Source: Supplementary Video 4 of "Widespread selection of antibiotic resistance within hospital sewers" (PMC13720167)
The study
The authors test whether wastewater from Swedish hospitals and municipal treatment plants selects for antibiotic-resistant bacteria, and which antibiotics might be responsible. Part of the work looks at cellular effects of sterile-filtered hospital wastewater on E. coli.

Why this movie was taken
It belongs to a control set of four videos (untreated, CCCP, wastewater HWW1, wastewater HWW2) on membrane potential. The cells are E. coli RC1 (Δlac Δara ΔminCDE) carrying plasmid pFX9, which expresses GFP-MinD and MinE, induced with 10 µM IPTG. Green is GFP-MinD, a cell division site regulator whose localisation depends on the membrane potential. Cells were pelleted and resuspended in HWW2, a 24 h composite sample from the Sahlgrenska University Hospital (January 2022), with IPTG re-added. After 30 min of exposure they were filmed by fluorescence microscopy (100× oil objective), one image every 15 s for 2 min (9 frames). Single panel; no scale bar or printed clock.

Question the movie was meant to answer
Where is GFP-MinD in the cells over time after exposure to this wastewater, and what does that indicate about their membrane potential?

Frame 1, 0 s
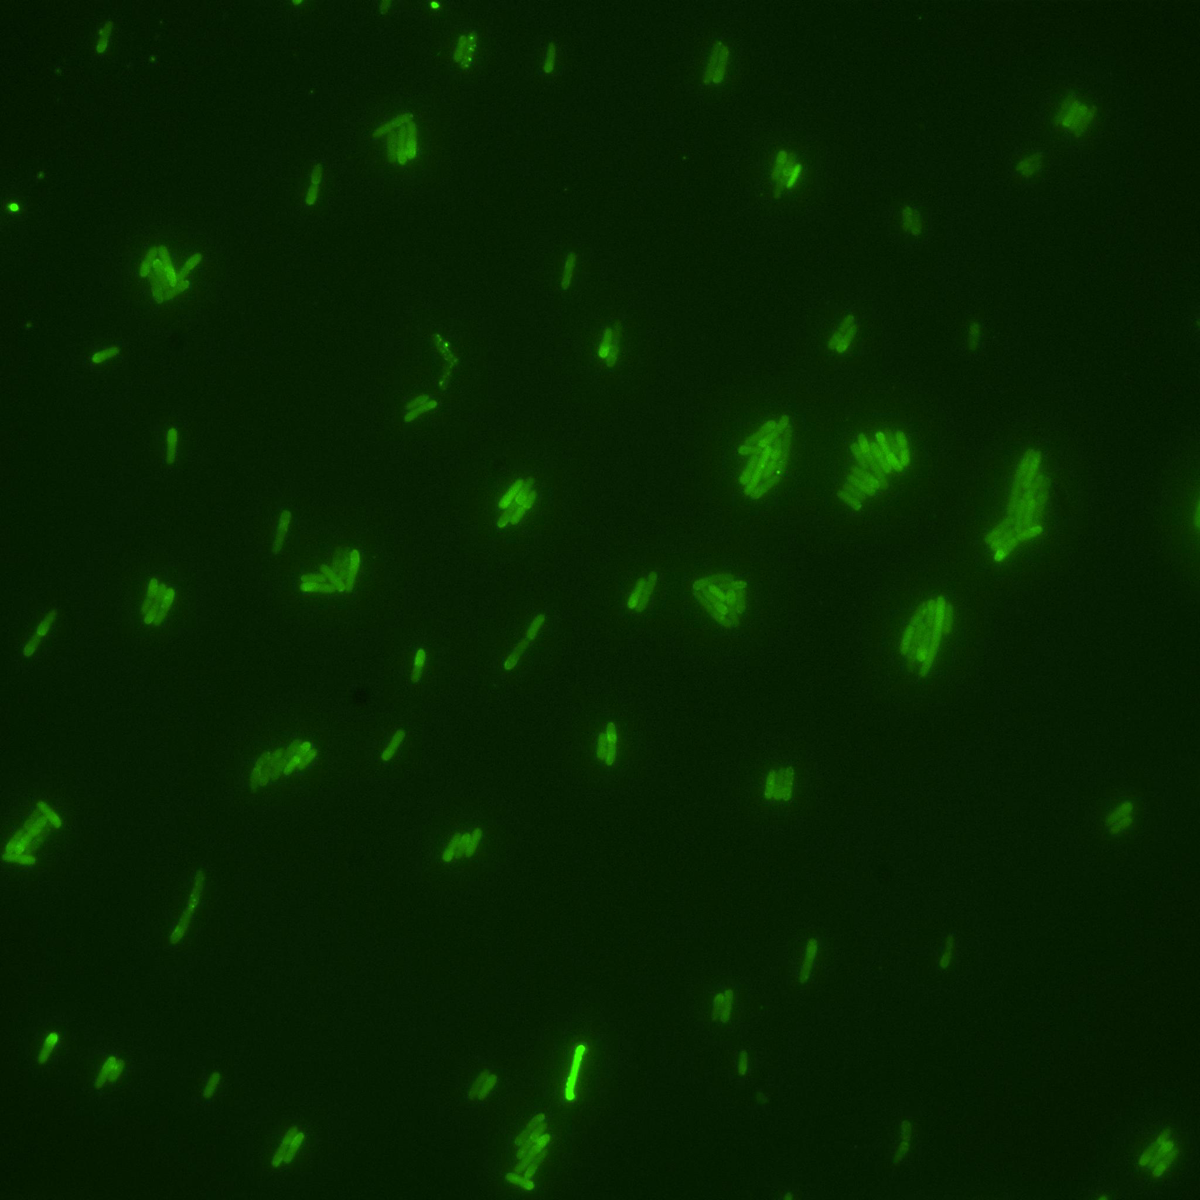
These E. coli cells have lost their own Min system (ΔminCDE) and depend on plasmid-encoded GFP-MinD and MinE. In other work, ATP-bound MinD dimerises and inserts its C-terminal amphipathic helix into the inner membrane. MinE then stimulates ATP hydrolysis and releases it, so MinD swings from pole to pole over tens of seconds to a minute or two. With MinC present, this oscillation keeps division away from the poles; here it serves only as a reporter. MinD's membrane binding is favoured by the membrane potential, so uncouplers such as CCCP disturb its polar localisation. The experiment asks whether 30 min in hospital wastewater does the same.

At this moment many cells still gather GFP-MinD at one end: several single rods and cells at colony edges have one pole brighter than the rest, as expected for a cell caught mid-cycle. Others, especially within the packed microcolonies, look nearly even, which could mean MinD in transit, cytoplasmic MinD, or blur from neighbours. A few cells carry small puncta, and one rod is far brighter, probably from higher expression. The polar caps suggest that a membrane potential persists in at least some cells, but only caps switching poles in later frames would show that the oscillator is running.

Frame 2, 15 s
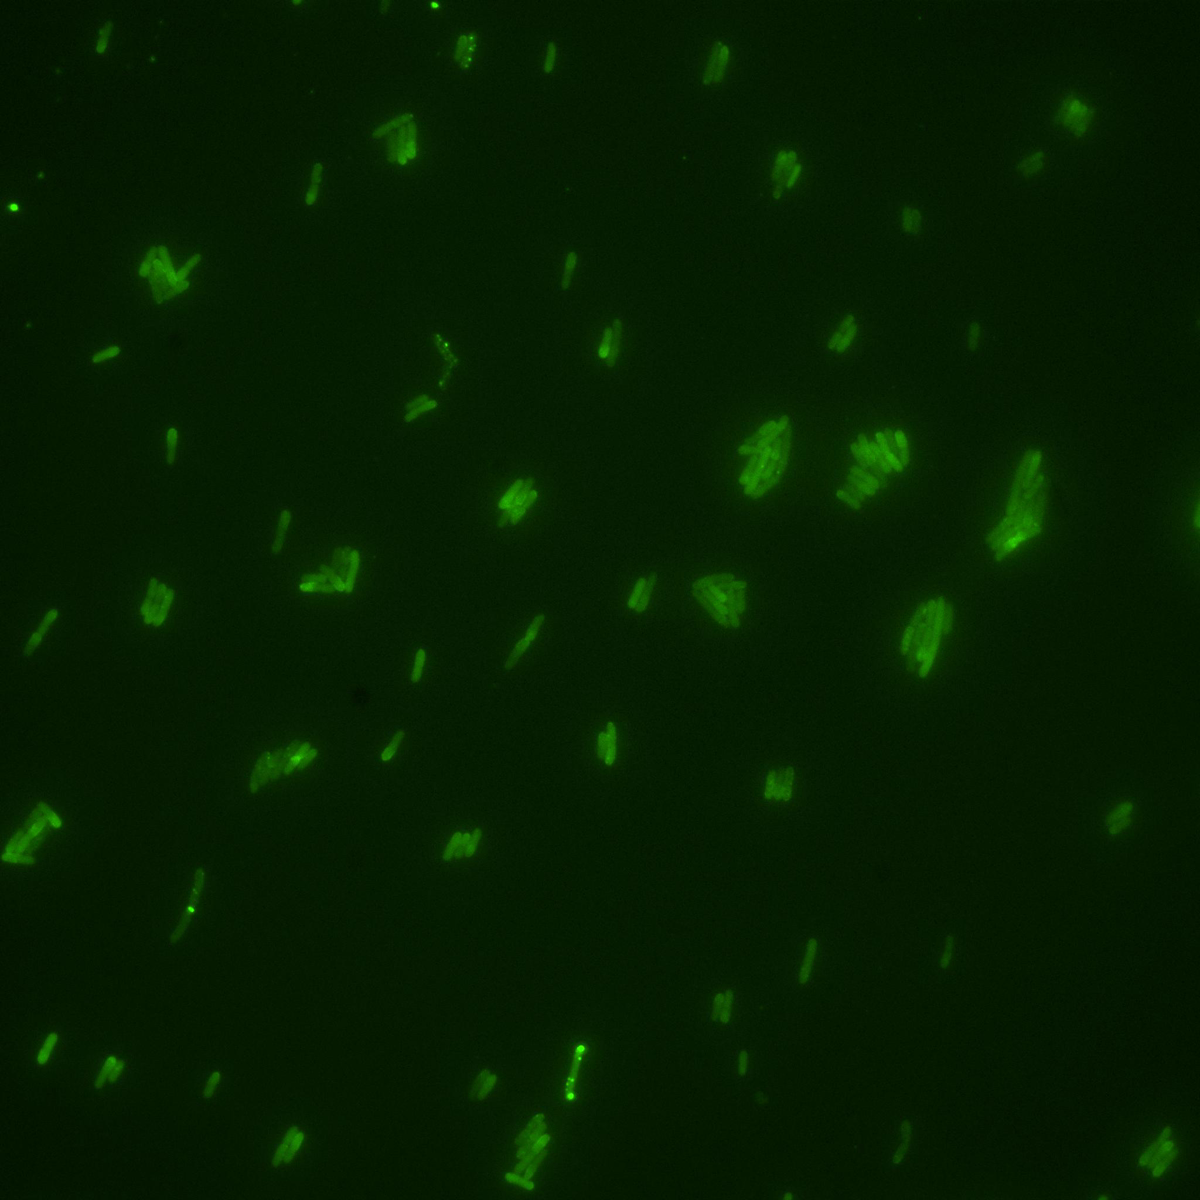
GFP-MinD is being redistributed within 15 s in many cells, so the Min system is still dynamic after exposure to HWW2. In a constricted, dividing pair near the centre, MinD has left the lower half's outer pole, thinned at the upper one and gathered on both sides of the division site. At least one isolated rod on the left and one cell at the edge of the lower-left colony have already moved MinD from one end to the other, and a few rods that had one bright cap now look nearly even, as expected if MinE is stripping the cap and MinD is in transit. Bleaching could dim whole cells, but not move signal between sites. This suggests these cells still have ATP and enough membrane potential for MinD to bind the membrane. Other cells keep their cap.

The very bright rod behaves differently: its body has lost more than half of its diffuse signal, leaving puncta at both poles and along its side, where typical cells lost under a fifth. Its envelope probably failed and soluble GFP-MinD leaked out, leaving clusters that may already have been present. A bright rod in a small colony in the upper right loses about half its signal in the same interval but leaves no puncta. A long rod now has a bright midcell spot while one half has dimmed, which may be clustering or relocation.

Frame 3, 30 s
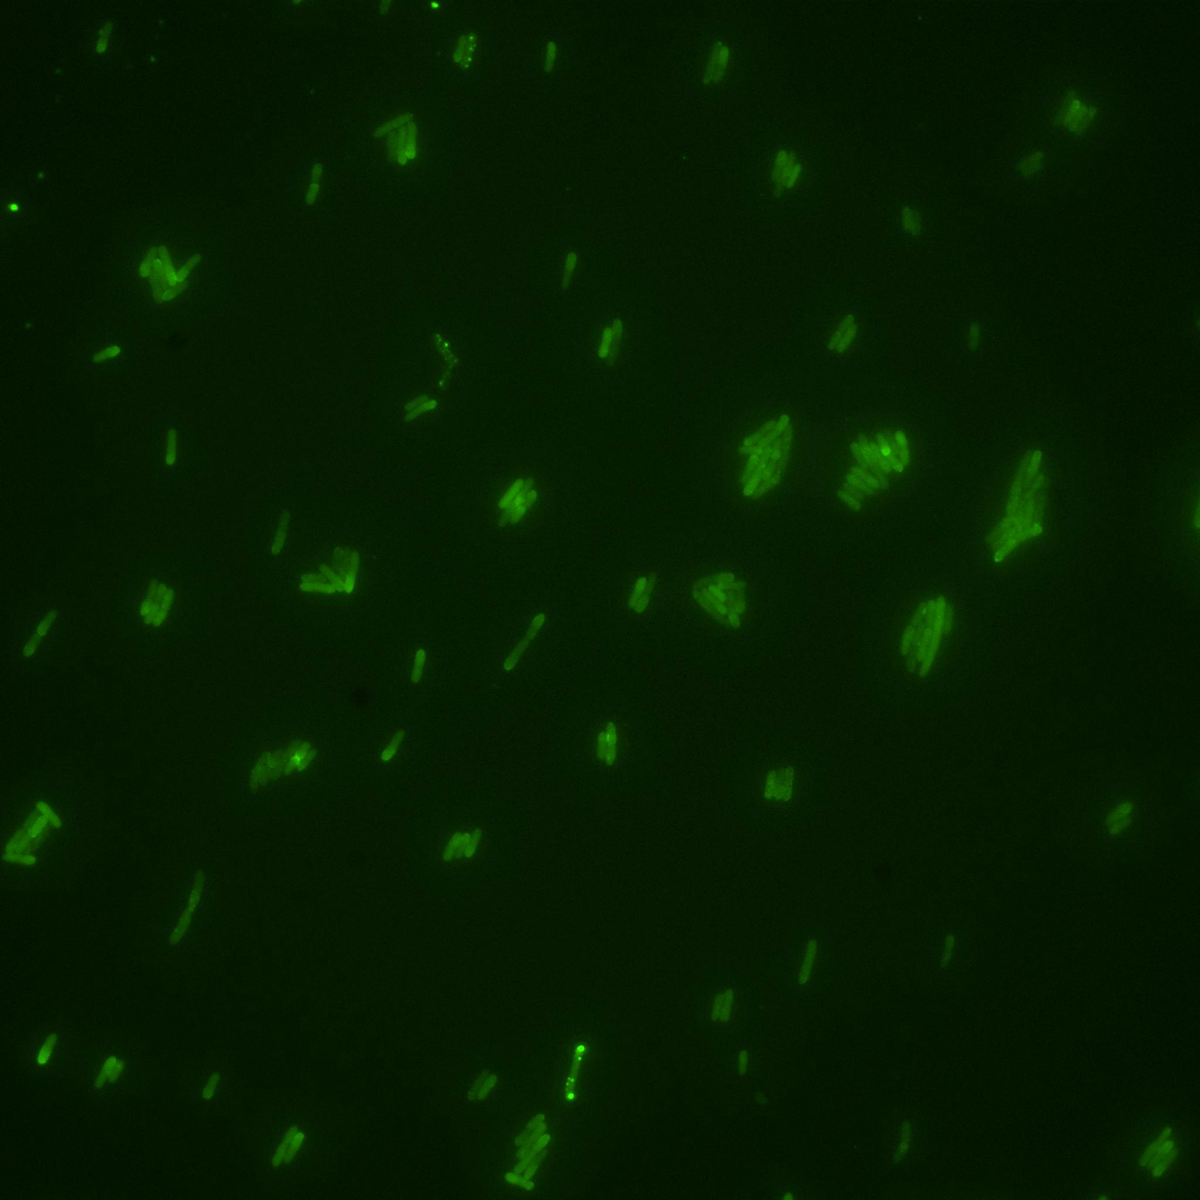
The Min oscillator is running in wastewater-exposed cells, because MinD now returns to sites it had left and full pole-to-pole reversals are visible. At least four isolated rods that held MinD at one end at 15 s now hold it at the other. In the constricted pair near the centre, MinD has gone from the division site back to both outer poles, so each half seems to oscillate on its own, here in mirror image. A long rod at the left edge, also constricted, runs differently: its two halves swap in opposite phase, one filling beside the septum while the other fills its outer end. In a small cluster beside the central pair, one cell's brighter end has switched. Such reversals need repeated ATP-dependent membrane binding and MinE-driven release, suggesting that these cells keep an energised membrane, though they do not measure its potential.

The other long rod's midcell spot has vanished, so it was probably a transient MinD accumulation rather than a stable cluster. By contrast, the puncta in the very bright rod and in a speckled dim cell stay put, consistent with aggregated MinD or damaged cells outside the cycle. Many rods still look nearly even, so the response is mixed.

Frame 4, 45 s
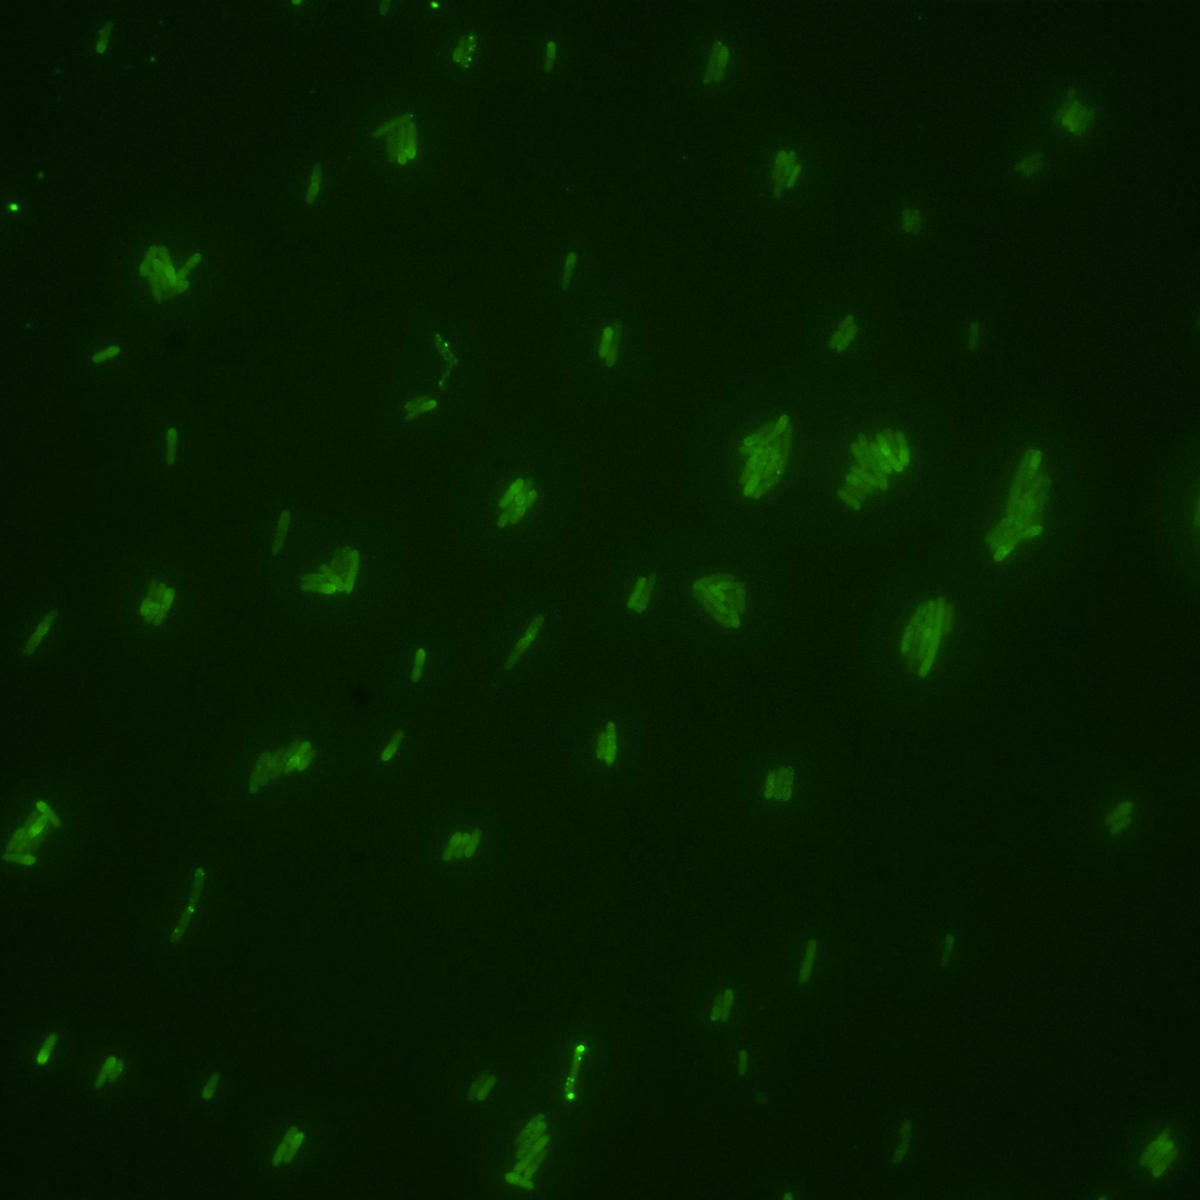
The Min oscillator is completing repeated cycles: in the constricted pair near the centre, MinD has left the outer poles and gathered at the division site again, as it did at 15 s. Septum, outer poles, septum in successive frames fits a period near 30 s, though sampling every 15 s could hide a faster one; in other work, GFP-MinD from the same plasmid cycled in about 20 s in untreated E. coli (PMC3793866). At least two other constricted rods now make the same shift toward midcell, and one isolated rod on the left returns MinD to the end it had left at 30 s. These cells evidently still make ATP and have membrane that MinD can bind, which argues against a complete CCCP-like collapse of potential but not against partial depolarisation.

The long rod's midcell spot has returned at the same site, with smaller spots toward its ends. This supports recurrent MinD assembly, although its compact form is unlike a broad polar cap. The very bright rod's puncta remain fixed, and many other cells change little, so the population is still mixed. Slight general dimming is probably bleaching.

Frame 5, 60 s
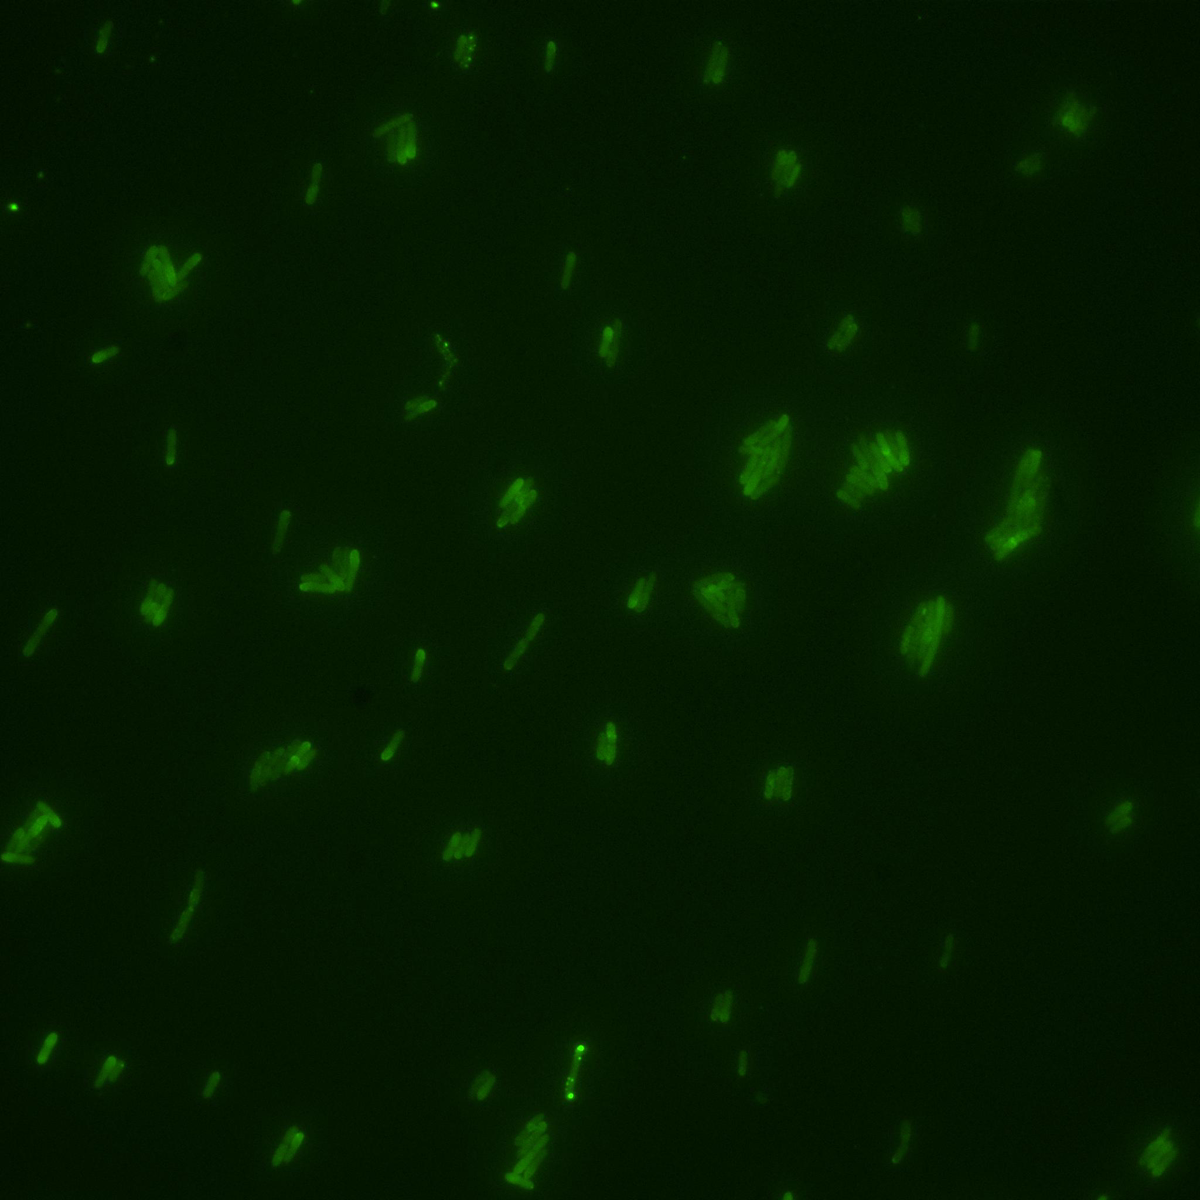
Pole-to-pole reversals continue in isolated rods, some now on their second or third swing. At least four of them, and two cells at the edge of the lower-left colony, have moved MinD from one end to the other within 15 s. One end dims as the opposite end brightens, which bleaching cannot produce; MinE is probably releasing MinD from the old cap while MinD-ATP rebinds at the far pole. In the constricted pair near the centre, the upper half has sent MinD back toward its outer pole, but the lower half holds it spread along its length, so the two no longer match exactly. The long rod at the left edge has emptied its midcell zone toward both ends.

The oscillator is therefore widespread after wastewater exposure, which argues further against a collapse of membrane potential. Some single rods keep the same bright end, so they may be cycling more slowly, stalled, or sampled at matching phases. The other long rod has lost its midcell spot again, supporting recurrent assembly, while the very bright rod's puncta remain fixed.

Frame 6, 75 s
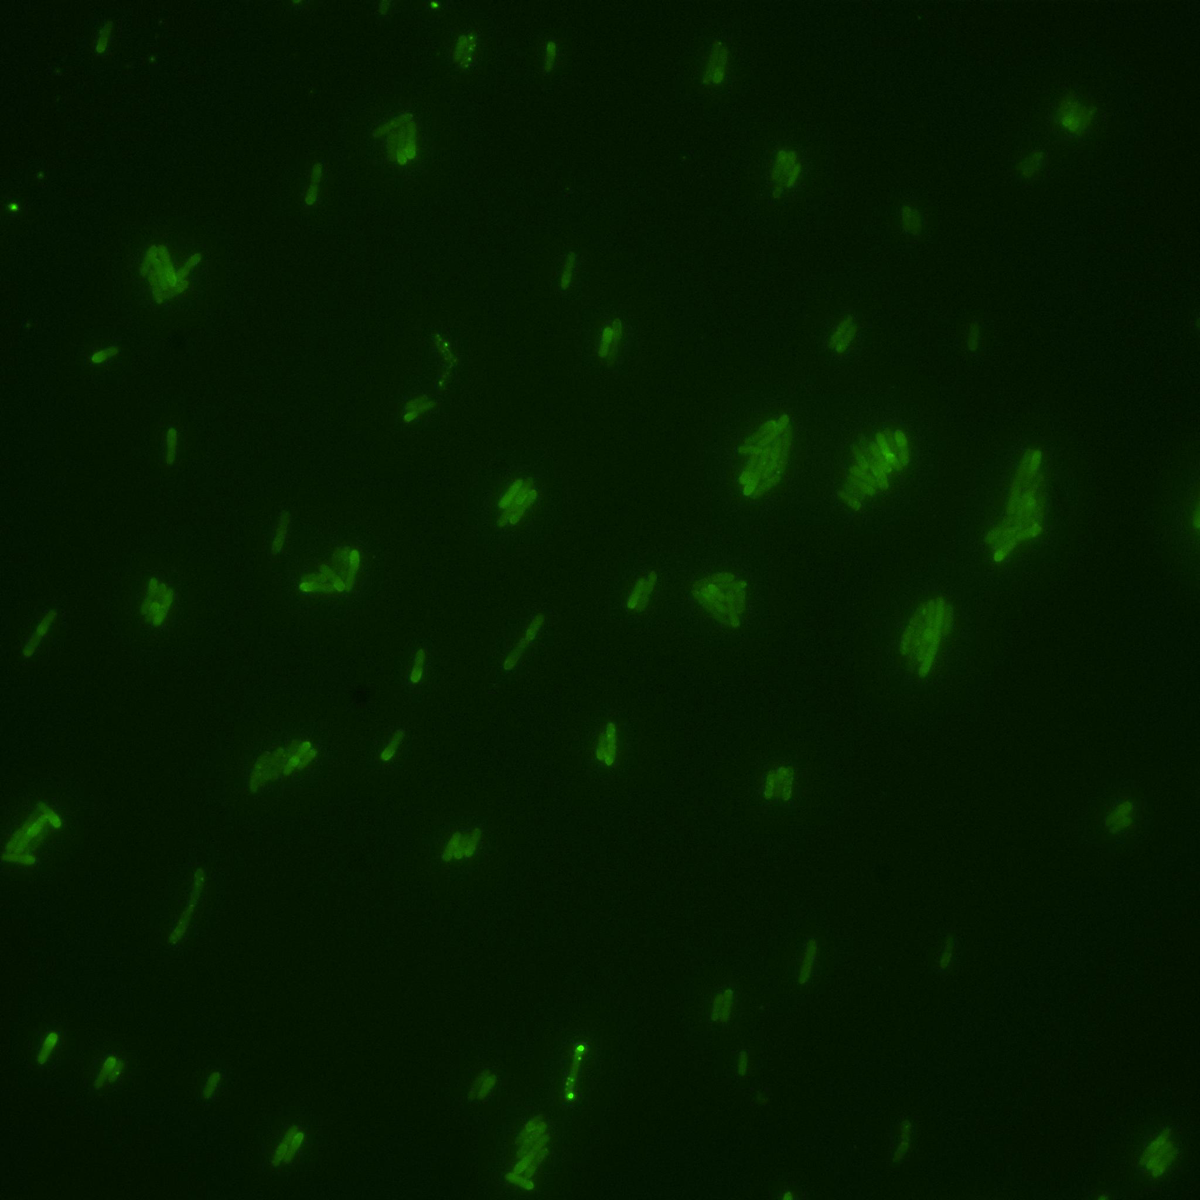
The Min oscillator keeps cycling, and the constricted pair near the centre now has its two halves out of step. The upper half has gathered MinD beside the septum while the lower half has moved it to its outer pole, so the earlier mirror-image pattern has broken down. The long rod at the left edge shows the same opposite arrangement, one half bright beside the septum and the other toward its outer end. The halves probably run as separate oscillators, perhaps because the septum restricts exchange.

Reversals also continue in isolated rods. In at least three of them, the end that held MinD at 60 s has dimmed while the opposite pole has filled. One cell in the small cluster below the speckled cell has also flipped ends.

Packed colonies show it too: at the lower end of the large right-hand colony, a bright patch has given way to bright ends on either side, probably MinD leaving midcell for both poles of a predivisional cell.

Several single rods keep the same bright pole; with 15 s sampling they could be slow, stalled or seen in phase. The very bright rod's puncta are unchanged.

